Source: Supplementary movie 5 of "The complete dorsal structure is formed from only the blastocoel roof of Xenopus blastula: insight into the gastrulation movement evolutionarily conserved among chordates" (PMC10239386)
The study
The authors test a model of amphibian gastrulation by removing, explanting or transplanting parts of Xenopus laevis embryos, and compare gastrulation with that of other chordates. They also use the frog Odorrana supranarina, whose egg has a large, condensed yolk and cleaves only partially (meroblastic cleavage on the animal pole side).

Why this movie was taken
To follow whole O. supranarina embryos from the fertilized egg. Eggs were embedded in gelatin to prevent the rotation that follows a shift of the centre of gravity. No gene manipulation, fluorescent marker or dye is described; the meaning of the green and yellow tones is not stated. Two embryos lie side by side in one field; whether they differ in orientation or treatment, and which side faces the camera, is not stated. A small date and clock stamp is at lower left, too small to read reliably. Frame interval and scale are not given. The species' embryos were kept at 18 °C.

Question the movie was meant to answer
Where on the egg do the dorsal structures form when the egg cannot rotate freely?

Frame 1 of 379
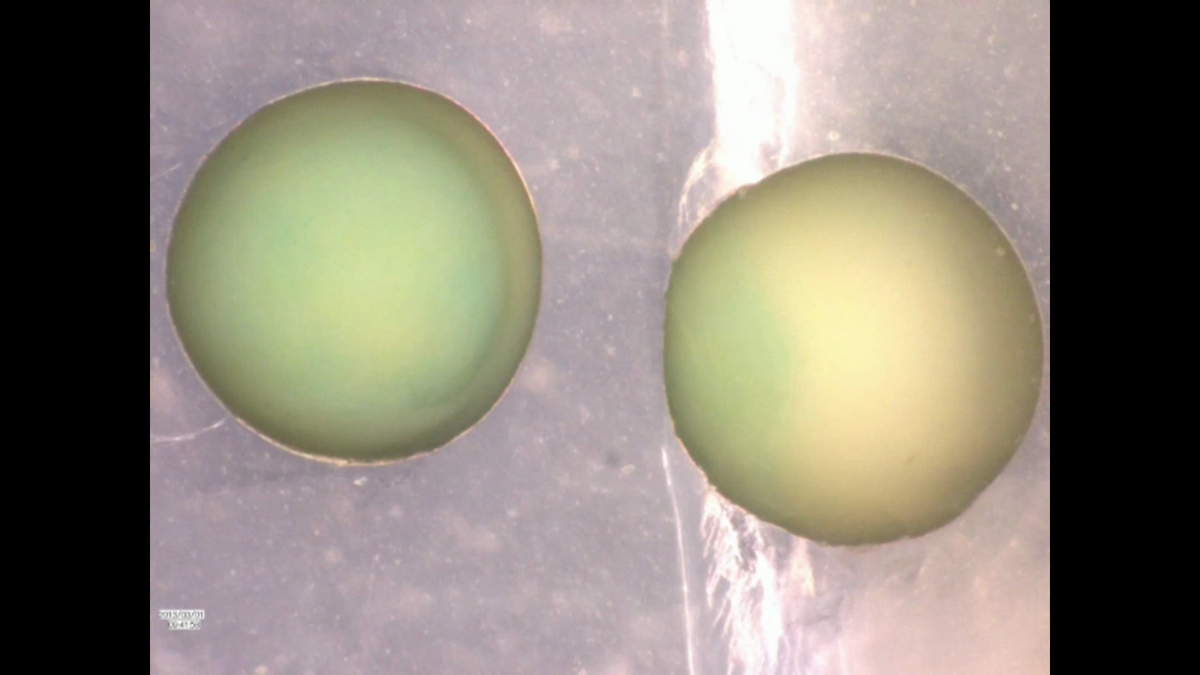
Each embryo carries a dense, compact yolk mass, and in this species cleavage cuts only the animal side, so a cap of cells should sit on yolk that divides late or incompletely. In Xenopus, fertilization sets off cortical rotation along microtubules, which carries dorsal determinants from the vegetal pole toward one side. There, stabilized β-catenin specifies the organizer, and the dorsal blastopore lip later forms. As cells move and cavities form, a free embryo turns when its centre of gravity shifts. Gelatin is meant to block that turning, so the site where the lip and neural plate appear can be read against the original egg axis.

Both embryos show two surface territories with a rather sharp border: one covers most of the left embryo's face, while the same kind occupies only one side of the right embryo beside a paler expanse. The two are probably vegetal yolk and the animal cell cap, so the left embryo shows mainly its vegetal side and the right one mainly its animal side. No furrows or cells are resolved. That would fit an uncleaved egg, but also a blastula or early gastrula whose cells are too small to see, so the starting stage cannot be read from this frame.

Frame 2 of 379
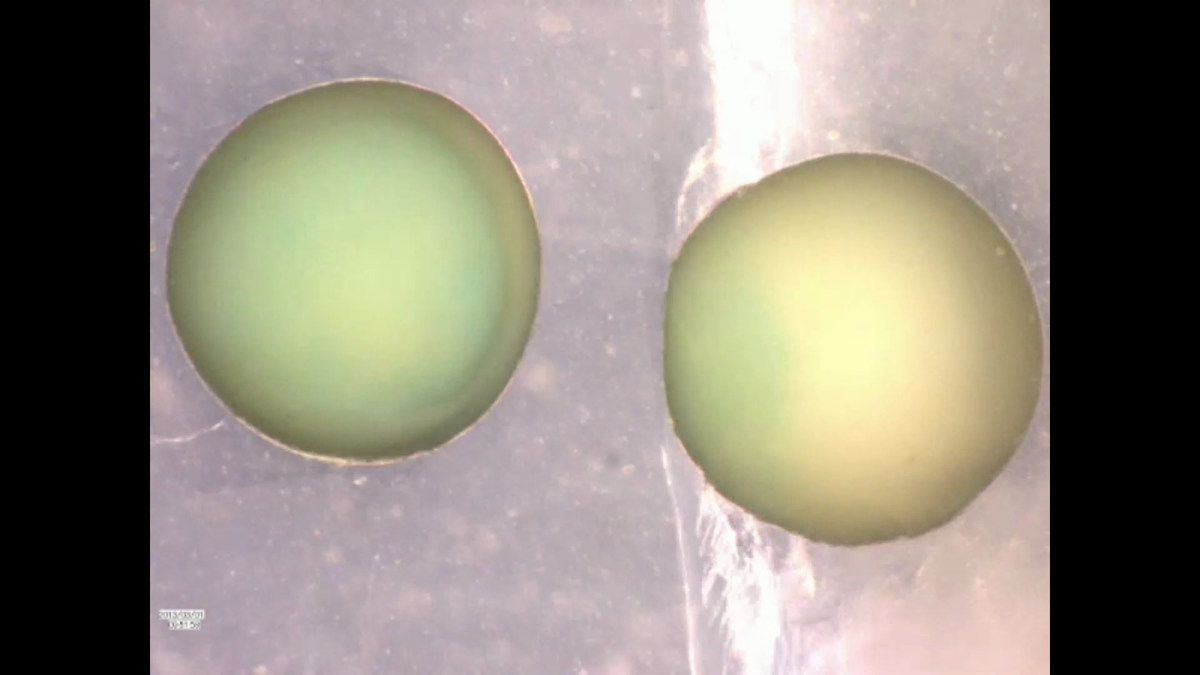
Neither embryo has visibly changed: both faces stay smooth and unfurrowed, and the border between the two surface territories of the right embryo holds its place. The paler expanse looks slightly brighter, but so does the lighting, so this is no evidence of yolk or cytoplasm moving.

The stillness suggests that the gelatin is holding each embryo's orientation, as intended, at least over the ten minutes that the clock advances. It says little about the interior. In a large, yolky frog embryo kept at 18 °C, cell division, spreading of the cell cap and rearrangement of deep cells are all slow, and ten minutes is too short for any of them to show on an unmarked surface.

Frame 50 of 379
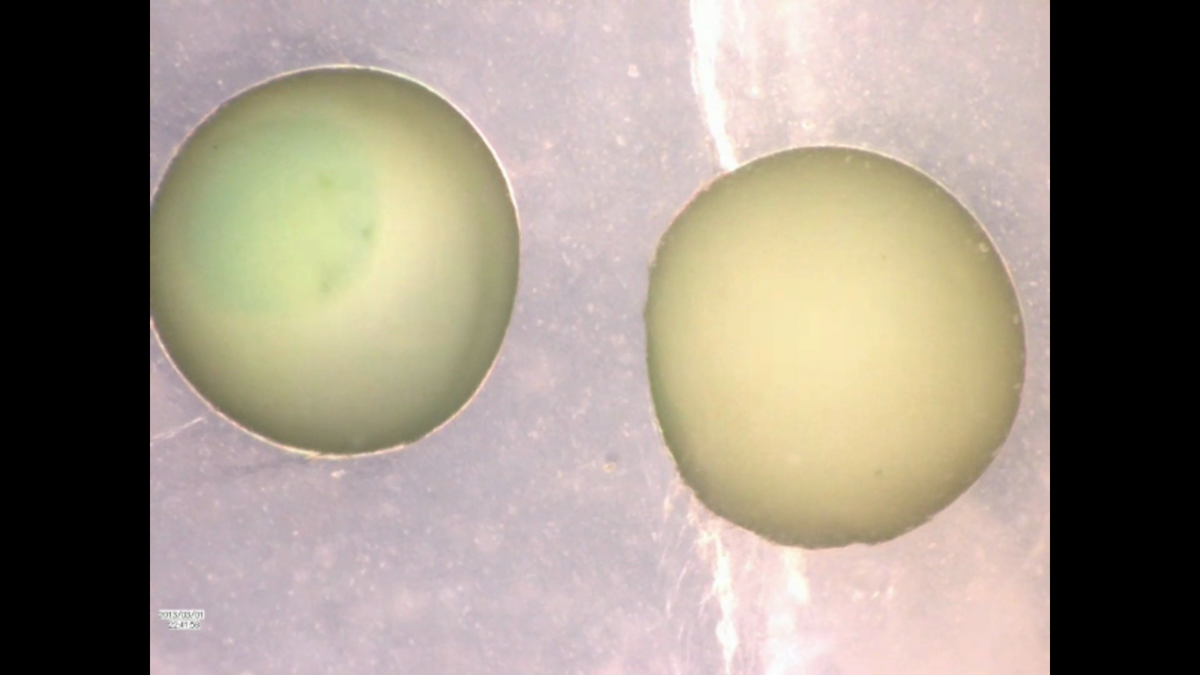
The embryos are probably gastrulating: a pale outer cell layer spreads over the yolk by epiboly while the exposed yolk shrinks toward a blastopore. In the left embryo, yolk that filled most of the face is now a sharply bounded disc about half the embryo's width. Its margin sweeps in from one side, while the opposite margin hardly moves; in the right, the margin advances until the yolk leaves view. Bulk turning alone cannot explain the disc's shrinkage, but may contribute to its shift.

Dark spots collect just inside the advancing margin on one side of the left disc and travel with it, and similar ones appear briefly at the right embryo's margin. They may be pigmented, constricting bottle cells of an early lip, which would make the fast side dorsal, though that is unproven. In Xenopus, radial intercalation thins and spreads the ectoderm while marginal cells move inward; that is hidden here.

The clock gives thirteen hours for this change, so the embryos were probably already late blastulae or early gastrulae at the start, with cells too small to resolve.

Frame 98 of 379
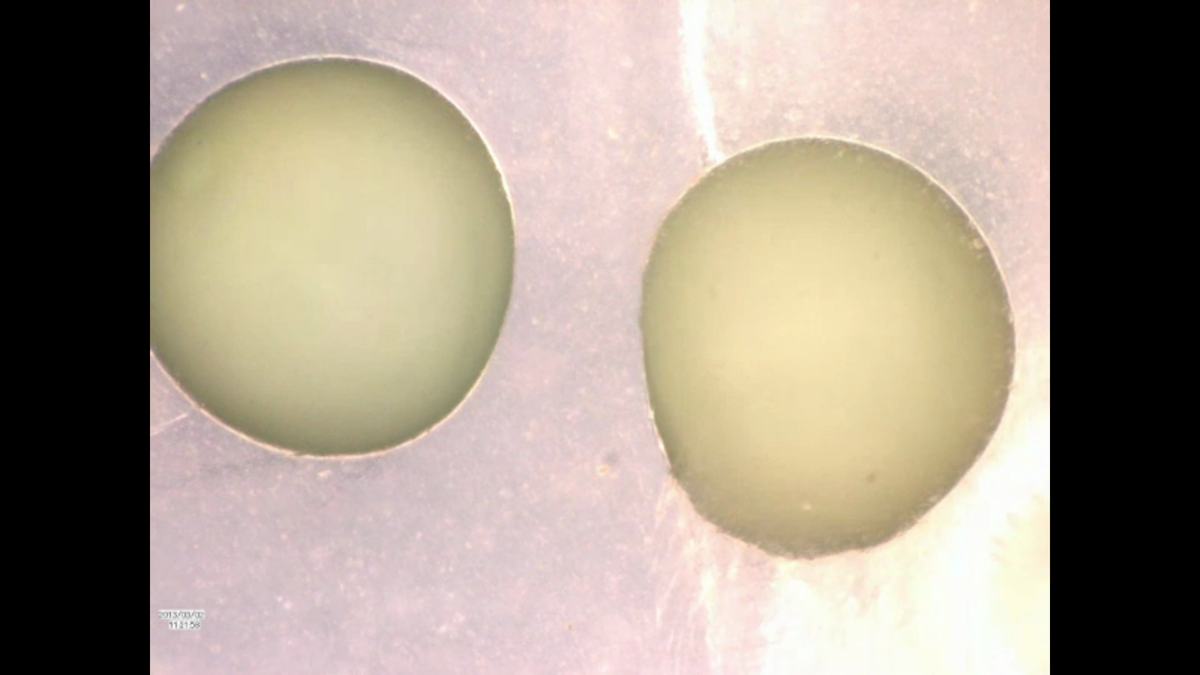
The left embryo's outer cell layer has nearly closed over the yolk. Over twelve hours forty minutes by the clock, the exposed disc shrinks steadily toward one edge, and only a faint oval remains at the rim, probably the last of the yolk plug. Treated as a cap on a sphere, the disc narrows from about 33° to 24° in angular radius in the first three hours while its centre moves some 17° toward the rim. The advancing margin therefore does almost all the travelling, and the far margin stays near the limb. This could mean that the lip closes from one side, as gelatin-held embryos of other amphibians do, from the dorsal lip toward the ventral lip [PMC4402005]. Even closure combined with turning of the embryo would look much the same, and no mark on the ectoderm separates the two.

The dark spots draw together and keep just ahead of the margin until they fade near the rim. They may be cells at the lip or yolk-surface pigment gathered as that surface contracts.

The right embryo stays uniformly covered and elongates slightly. Neither embryo shows a neural plate, so dorsal position remains open.

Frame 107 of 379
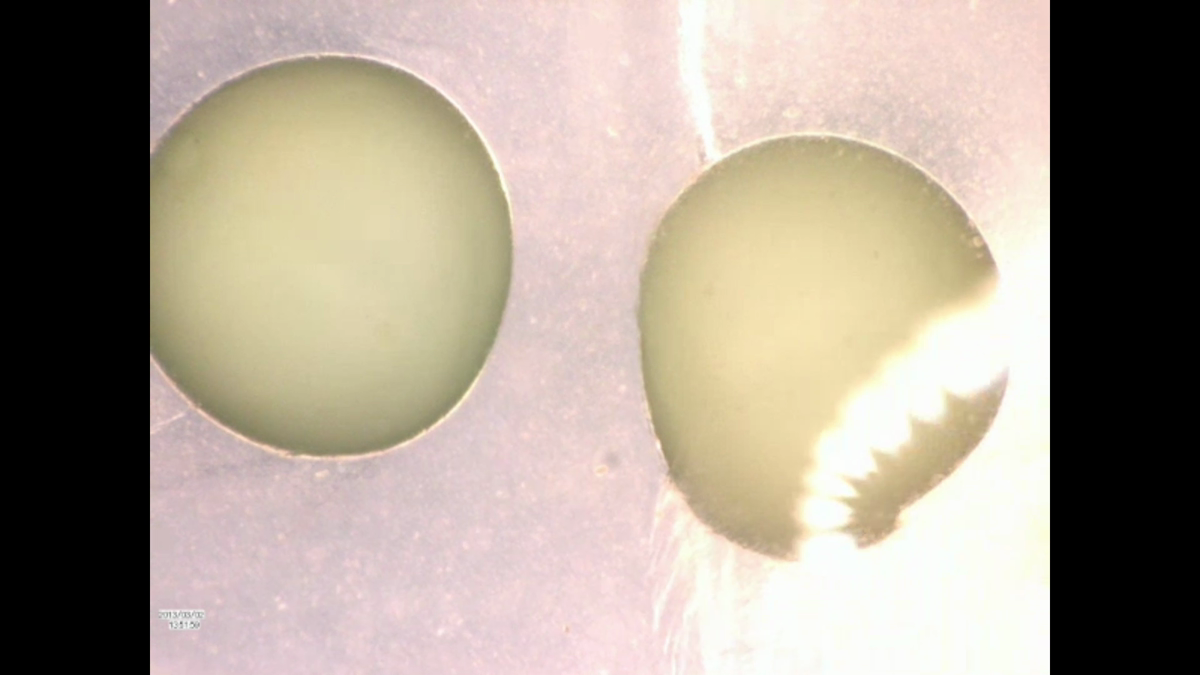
The left embryo is probably still closing its blastopore at the edge of view: a faint oval of tissue at the rim, where the yolk disc was last seen, becomes smaller and slips slightly toward the limb. The rest of both outer cell layers stays smooth and continuous, with no groove or neural fold. The scalloped bright band sweeping inward across the right embryo is probably lamp glare from a shifting gelatin or fluid surface, since it is continuous with the glare outside the embryo, and not a blastopore, furrow or wound. The flattened, notched margin beside it may be distorted the same way.

That weakens my earlier suggestion that tissue extension elongated this embryo; a changing gelatin mount now seems likelier.

The clock gives two and a half hours for this step. In other frogs, mesoderm involutes and converges beneath an outwardly quiet ectoderm as the blastopore closes. Similar movements may continue here, but dorsal position remains unresolved.

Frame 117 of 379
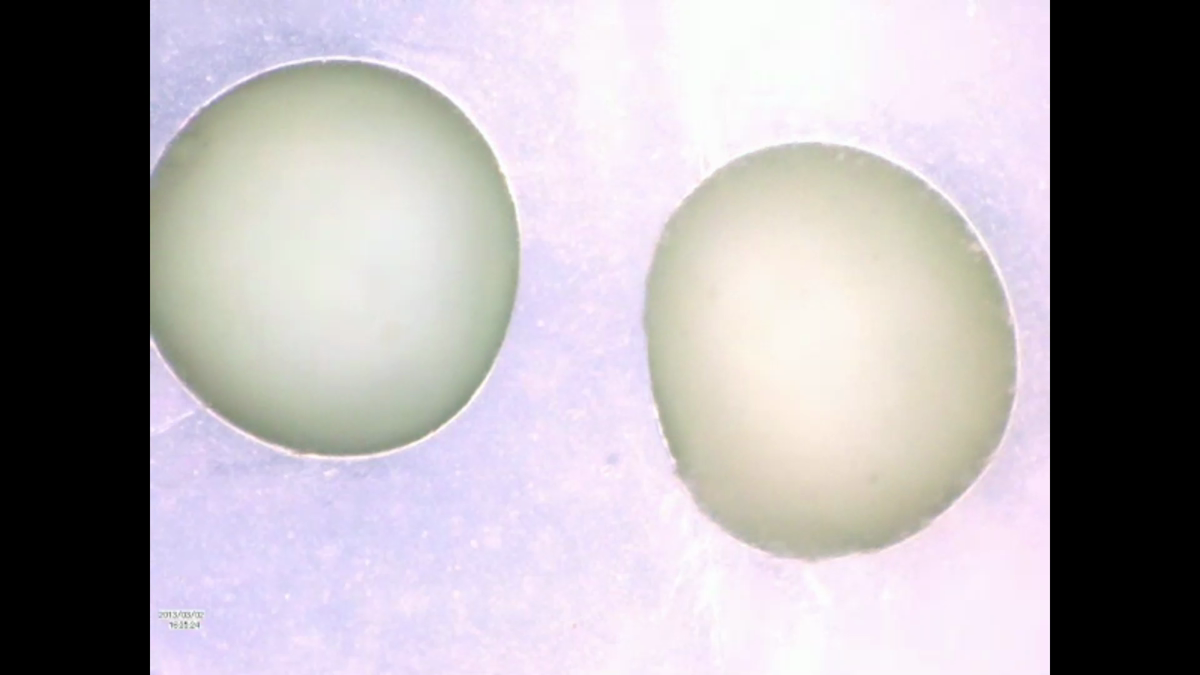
The left embryo's last trace of open blastopore is probably passing out of view. The oval at the rim keeps shrinking, is flanked by darker tissue that could be closing lips, and now lies almost at the limb. The rest of this face is smooth.

The right embryo's outer cell layer is intact across the area the glare had crossed, and its margin is a smooth curve again, so the notch was optical and not a wound or lip. The paler faces at the end follow a lighting change that affects the whole field, and do not show yolk reappearing or pigment loss.

Small dark specks on the right embryo keep their places relative to its outline over what the clock suggests is more than two and a half hours. If they lie on the ectoderm, this face is not turning; if they sit in the envelope or gelatin, they say nothing about the cells.

In other frogs, involuted mesoderm continues to migrate and converge under a calm ectoderm, and the organizer induces neural tissue before any plate is visible. Neither embryo yet shows a dorsal landmark.

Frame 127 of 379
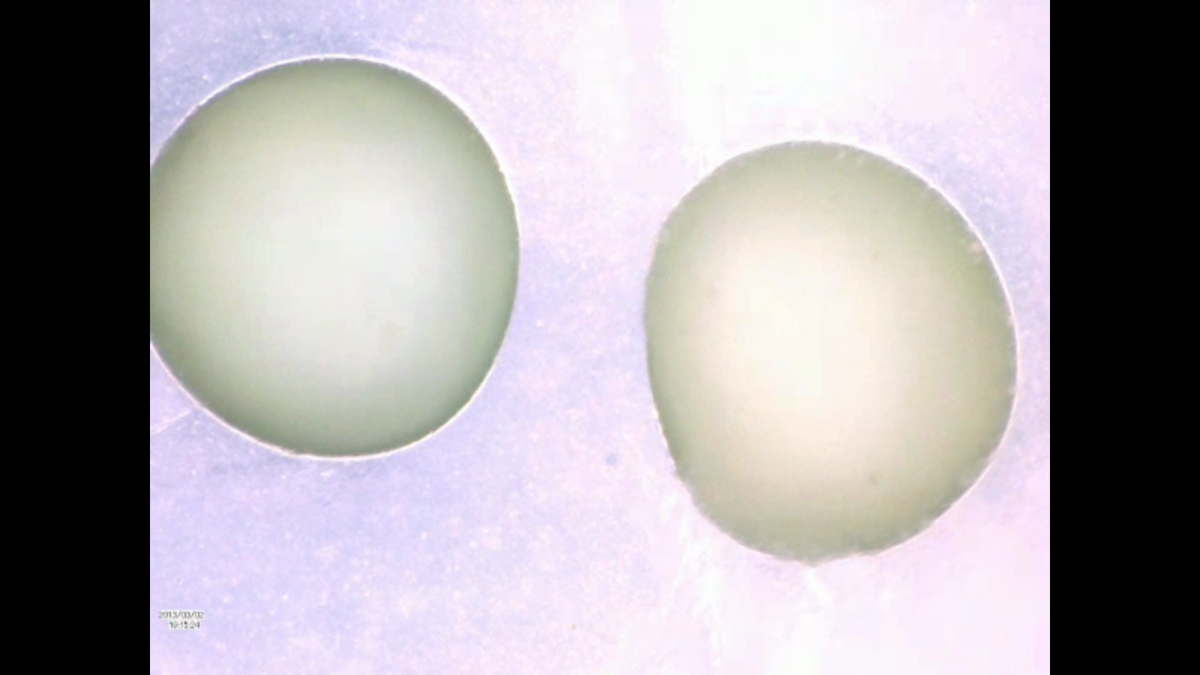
The left embryo probably finishes closing its blastopore, or carries it just out of view. The darker, mottled area at the rim is the last of the yolk-plug region, and it fades within the first half of this step, which lasts about two hours and forty minutes by the clock. A slow slide of the surface or a slight turn of the embryo could also have taken it round the limb.

Both visible faces otherwise stay quiet, with no lip, groove or neural plate. The faint patch on the left embryo and the specks on the right hold their positions, but they do not shift relative to the gelatin either, so they may sit in the envelope and cannot show whether the embryos are still.

In other frogs, mesoderm converges and extends beneath such a calm surface before the neural plate thickens. Similar work is probably under way inside or on a hidden side, so the dorsal position is still open.

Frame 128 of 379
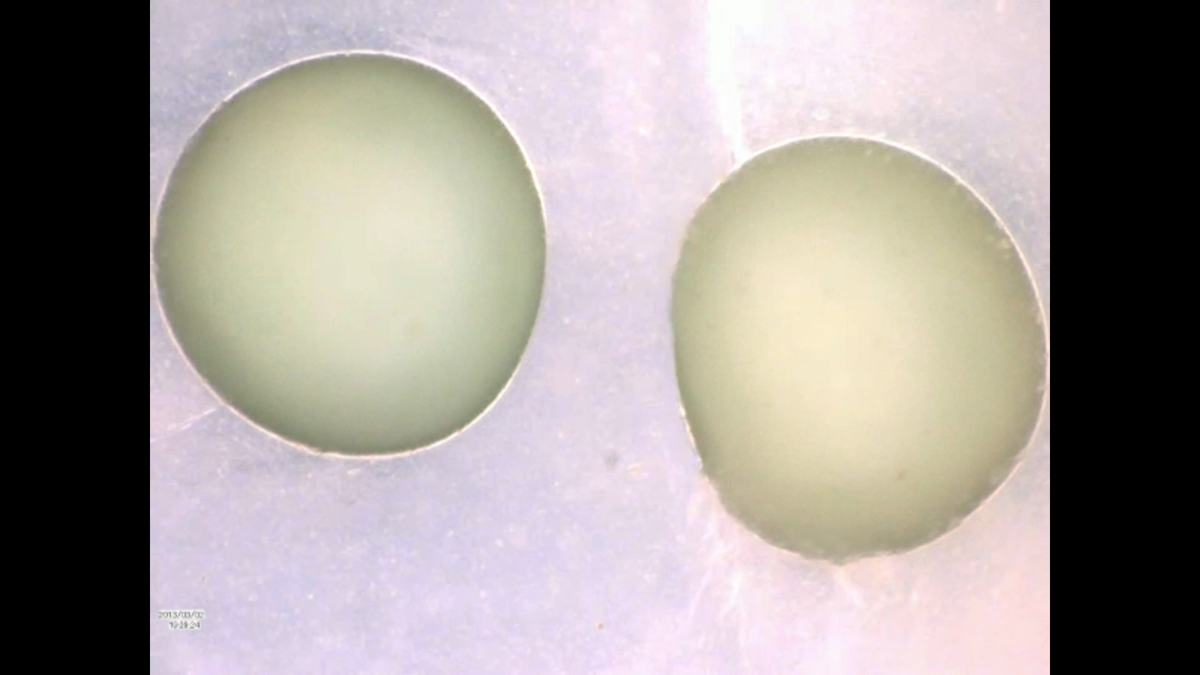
Neither embryo took a visible developmental step. Both shifted sideways by the same amount together with a scratch in the gelatin, so the dish was probably moved; the embryos did not migrate or turn. The left embryo's faint patch and the right embryo's specks kept their places within the outlines over these ten minutes by the clock. They also travelled with the gelatin, so they are not dirt on the optics, but they may sit in the envelope and say little about whether the ectoderm slides beneath it.

The shift also brings the left embryo's formerly cut-off flank into view. Its ectoderm is smooth there too, with no open yolk, lip, groove or fold, which fits a blastopore that has closed or lies beyond the limb.

The altered tone follows the dimmer lighting and is not pigment change. In other frogs, mesoderm can converge and extend under an equally calm surface; whether that is happening here, and where dorsal lies, remains hidden.

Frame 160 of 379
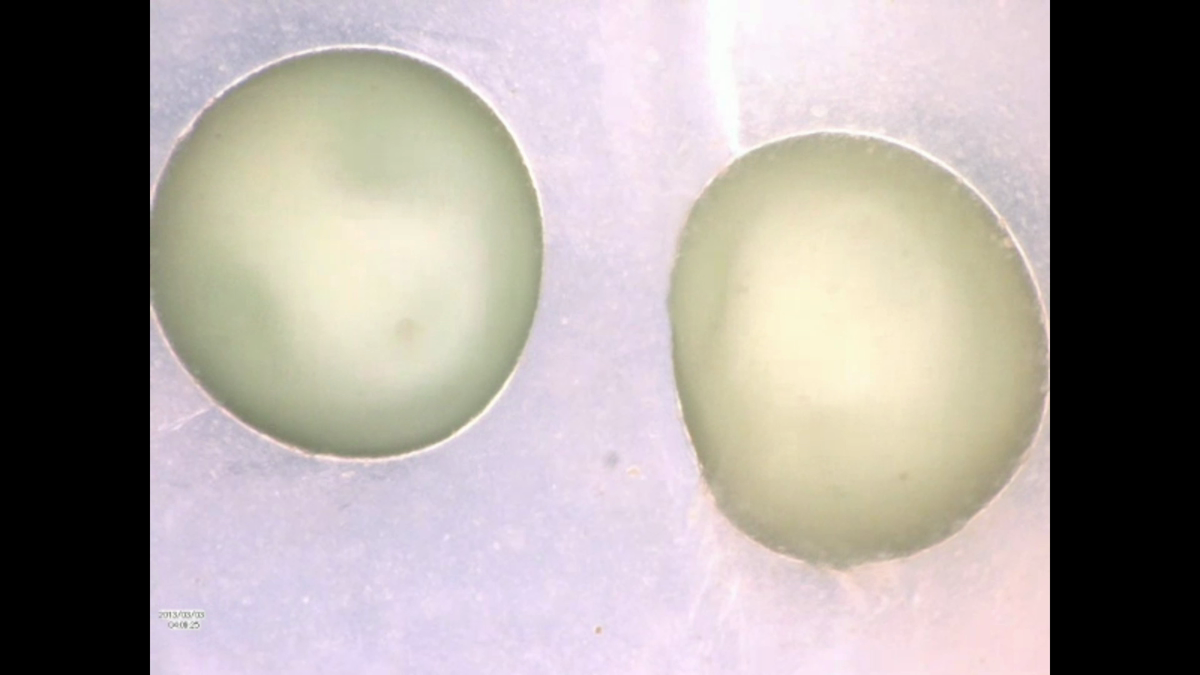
The left embryo is probably outlining its neural plate, ending the long quiet phase. Over eight hours forty minutes by the clock, a darker territory extends inward from one flank and a second follows from the opposite flank, leaving between them a pale field that is broad at one end and narrower toward the rim where the yolk disc was last seen. That keyhole shape fits a neural plate with a wide head end and a narrower trunk pointing back to the blastopore, with the darker territories as thinner flank over yolk. The fronts could instead be mesoderm advancing over yolk, or an enlarging cavity; tone alone cannot decide, and no raised folds are visible.

In other frogs, the neural plate thickens as columnar cells over the converging axial mesoderm, which would make it paler and more opaque than the flank.

The small patch within the broad end looks darker, but it keeps its place relative to the gelatin and may lie on the envelope. The right embryo develops a weaker dark zone along its flattened flank, perhaps the edge of a similar plate seen obliquely.

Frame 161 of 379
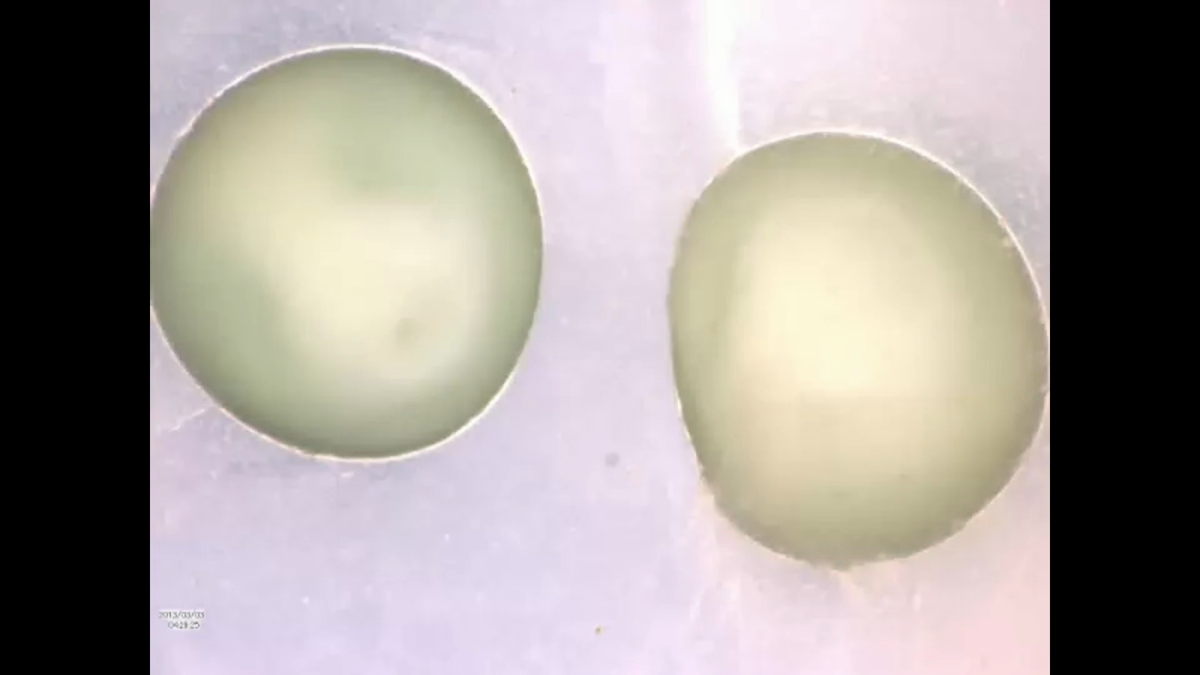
Neither embryo took a clear developmental step. The left embryo's two darker flanks keep their blurred inner edges in nearly the same places, with the pale, keyhole-shaped field still between them. They stand out a little more in both embryos, but the whole field also brightens and changes tone, so this is no evidence that cells or yolk moved.

The fronts advanced over hours, so little displacement is expected in the twenty minutes that the clock shows. That they persist through a lighting change supports real differences in tissue thickness or underlying yolk rather than shading, and is compatible with a thick neural plate between thinner flanks, though an enlarging cavity could still contribute.

Both outlines hold, so neither embryo is shifting in the gelatin. With no groove or neural fold on either face, the plate is still only a probable reading.

